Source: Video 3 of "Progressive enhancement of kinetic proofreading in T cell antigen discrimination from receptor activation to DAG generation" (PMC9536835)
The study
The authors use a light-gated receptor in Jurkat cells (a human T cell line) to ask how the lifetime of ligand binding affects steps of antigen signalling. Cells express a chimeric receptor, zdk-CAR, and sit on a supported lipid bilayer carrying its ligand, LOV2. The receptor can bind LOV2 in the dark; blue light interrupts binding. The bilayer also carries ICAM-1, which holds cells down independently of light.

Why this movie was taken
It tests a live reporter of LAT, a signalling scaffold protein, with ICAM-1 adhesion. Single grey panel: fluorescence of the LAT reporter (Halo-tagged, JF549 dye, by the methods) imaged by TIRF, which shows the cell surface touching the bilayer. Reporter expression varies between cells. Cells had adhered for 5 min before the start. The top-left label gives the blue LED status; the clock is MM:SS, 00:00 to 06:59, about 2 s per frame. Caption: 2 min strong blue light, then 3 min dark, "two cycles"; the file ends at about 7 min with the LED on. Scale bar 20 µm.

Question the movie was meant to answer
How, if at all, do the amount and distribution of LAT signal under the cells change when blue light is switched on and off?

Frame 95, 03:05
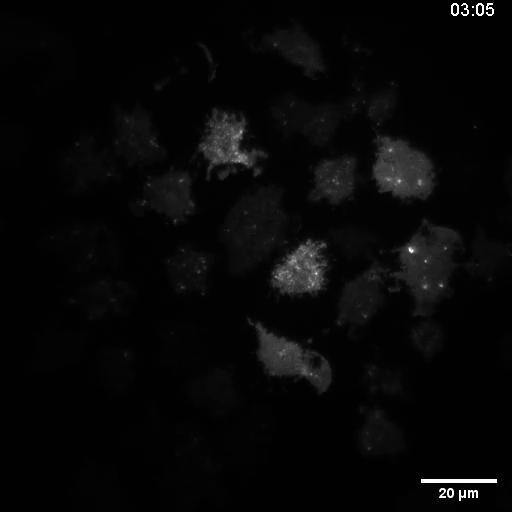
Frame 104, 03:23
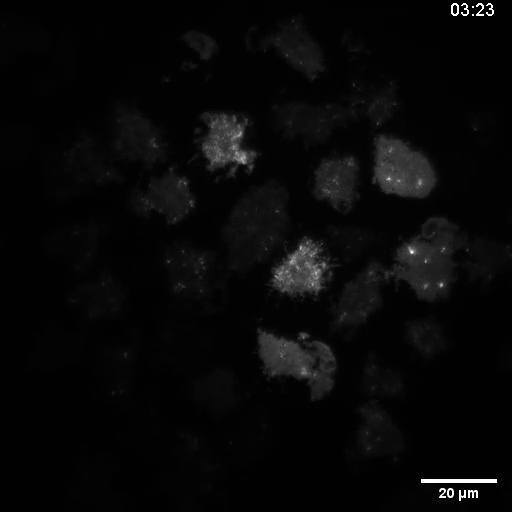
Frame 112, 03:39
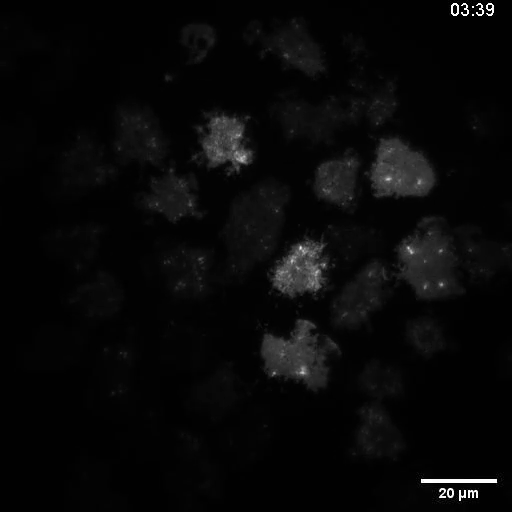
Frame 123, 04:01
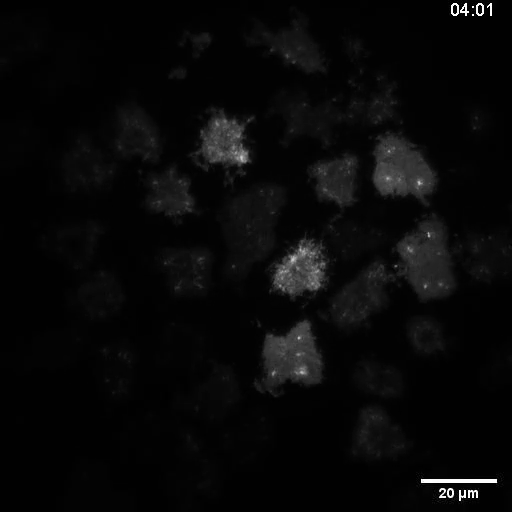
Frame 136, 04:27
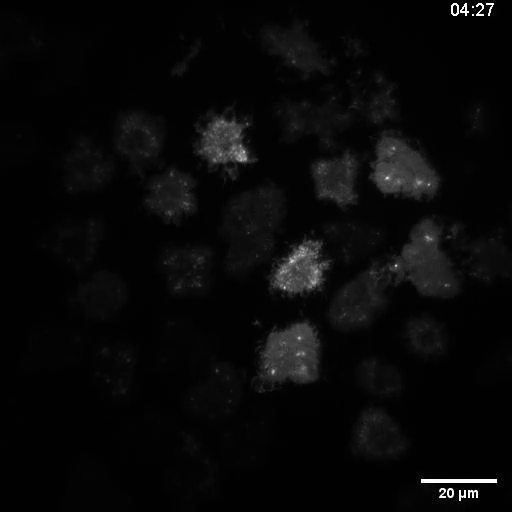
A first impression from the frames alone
LAT spots on small outposts precede contact filling in around them, in two cells. In the dark, the star-shaped cell's tuft carries a compact LAT spot from about 03:21. The spot stays nearly fixed while a lobe spreads around it and it brightens by 04:01. Separately, a point on the thin process beside the heart-shaped cell brightens by about 04:05, stays fixed and is engulfed as an arm fills in by about 04:35. Lobes made under light (star-shaped cell at 01:29-01:45 and its right-hand patch at 05:45-06:15) show no clear spot. One guess is that a receptor-engaged spot at a first touch point acts as a local anchor or actin-promoting site, so clusters can lead contact growth as well as follow it. There are only two cases, and either could be dense membrane or a vesicle.

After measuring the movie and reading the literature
LAT spots sometimes precede local contact filling
In one of two reported T cells a bright LAT spot on a thin outlying contact clearly came a few seconds before the cell filled in around it, but only 2 of 18 new lobes in the dark had a spot beforehand, so whether such spots help contacts grow is untested.

The tests a causal claim needs, blue light on one spot-bearing outpost plus membrane and actin markers, cannot be run on these files. A matched comparison was inconclusive, and a census of lobes went mostly against the idea that spots lead.

When a T cell touches ligand, LAT gathers into compact clusters. The first reader saw two spots on small outlying contacts, each followed by filling. Both spots are real, but only one of two leads. In the star cell, the spot and the tuft appear within the same 2-4 s; the spot creeps about 1 um and brightens mostly after the area is covered. On the heart cell's process, a dim point brightens about threefold at frames 122-125 while the surrounding footprint stays near 10%; filling starts at 126 and reaches 89% by 140, with the point nearly fixed. That is a lead of 6-8 s.

In six cells, 18 new dark lobes had a spot before in two, only after in five, and never in eleven; six light lobes had none. The census has a 12 s window and scores both index cases as 'after', so it can miss short leads. All seven spot-bearing lobes belong to the star and heart cells, and the dark-light difference is not significant (p about 0.09). The star cell's right-hand lobe preceded its compact spots, although a broad bright patch lay beside it already.

Against positions of matched local footprint, new dark edge spots gained +0.02 extra filling (n=58) or, at the medium threshold, +0.10 [-0.03,+0.23] (n=14), index cases excluded. Filling above 0.2 was more frequent for medium spots (0.36 vs 0.16), which counts against my reading, as do the positive but double-counted earlier test and the loss of strong spots to n=3. Two strong spots in light also filled, which counts against a dark-only effect.

Of four other movies opened, Zap70 has one suggestive weak, drifting point before a fan; its strong cluster came after filling.

My best reading, about 60%, is that clusters form quickly wherever membrane meets ligand in the dark and protrusion covers some of them. Seen: position and order. Untested: that the spots are signalling clusters, and any effect on growth. Dense membrane and cell overlap remain open.

The passages and Figures 2 and 5 that I opened do not relate clusters to contact growth; other figures were not viewed. The nearest opened paper, PMC2719804, already reports stable Vav1 clusters within 5-10 s of contact and actin spreading outward from contact sites. What is left is one clean local instance with LAT.

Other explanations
1. Spot as local anchor or actin-promoting site (first reader's guess), about 15%. For: heart process, 1 of 2 index cases; medium-spot trend. Against: only 2 of 18 dark lobes have a spot before; clusters inside the footprint also look fixed, so fixity does not single out anchors. The tests it needs (blue light on one outpost, F-actin imaging) cannot be run on these files.
2. Dense membrane, fold or pinned tip, about 12%. For: the heart point already existed dimly at f114-121; no membrane dye; two light edge spots also filled. Against: about threefold brightening in 4 frames with flat surroundings, and both spots fade while still covered, in the dark.
3. LAT vesicle, about 5%. Against: stationary for tens of seconds; published vesicles enter the contact later (45-60 s) than LAT clusters. Not tested here.
4. Overlap of neighbouring cells, about 5%: the heart process lies between two cells, so part of the filling may be the oval cell. Not testable in one channel.
5. Compression or display artefact, about 3%: ringing is visible round bright points, but the two spots persist for tens of frames and are unsaturated.

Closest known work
Nearest, opened by passages: PMC2719804. Vav1 microclusters assemble within 5-10 s of initial contact in Jurkat cells and are stable; F-actin is induced at TCR contact sites, then spreads outward driving filopodia and lamellipodia; Vav-null T cells fail to spread. Same: clusters at first contact before spreading, stationary, linked to actin. Differs: antibody-coated glass, whole-cell spreading, Vav1 not LAT, no single outposts.
PMC5964120 (opened by passages): LAT and Grb2 clusters form in contact areas as cells spread; vesicles at 45-60 s. No outpost analysis.
PMC12936205 (opened by passages): actin waves move TCR clusters outward, absent in Jurkat; spots here are nearly stationary.
Abstract openings only: PMC4167701 (filopodial integrin adhesions mature only if the nearby lamellipodium advances; reverse dependence), PMC4355629, PMC6624021, PMC5821895, PMC8222282, PMC10036606 (actin foci, LAT condensate-actin coupling, microvillar contacts).
Left as new: one clean instance of a LAT spot brightening on a single process 6-8 s before local filling in an already adhered, light-controlled CAR cell.

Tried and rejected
First spot-versus-control test gave a dark effect for strong spots (+0.16 [0.05,0.29], n=19; +0.12 [0.05,0.19], n=22 at a higher footprint threshold) but had overlapping boxes that counted the star tuft twice and included both index cases. With non-overlapping boxes and index cases removed, intervals included zero, but few strong spots remained (n=3), so the strong-spot effect is undecided, not refuted. A check printed nothing and was rewritten as a check. The census cannot resolve leads shorter than 12 s; single-frame tracks carry the timing. Its spot measure does not register the index spots as 'before', so its 2 of 18 may be an undercount of short leads. Thresholds were fixed per cell; three scales were tried at 20 s only.

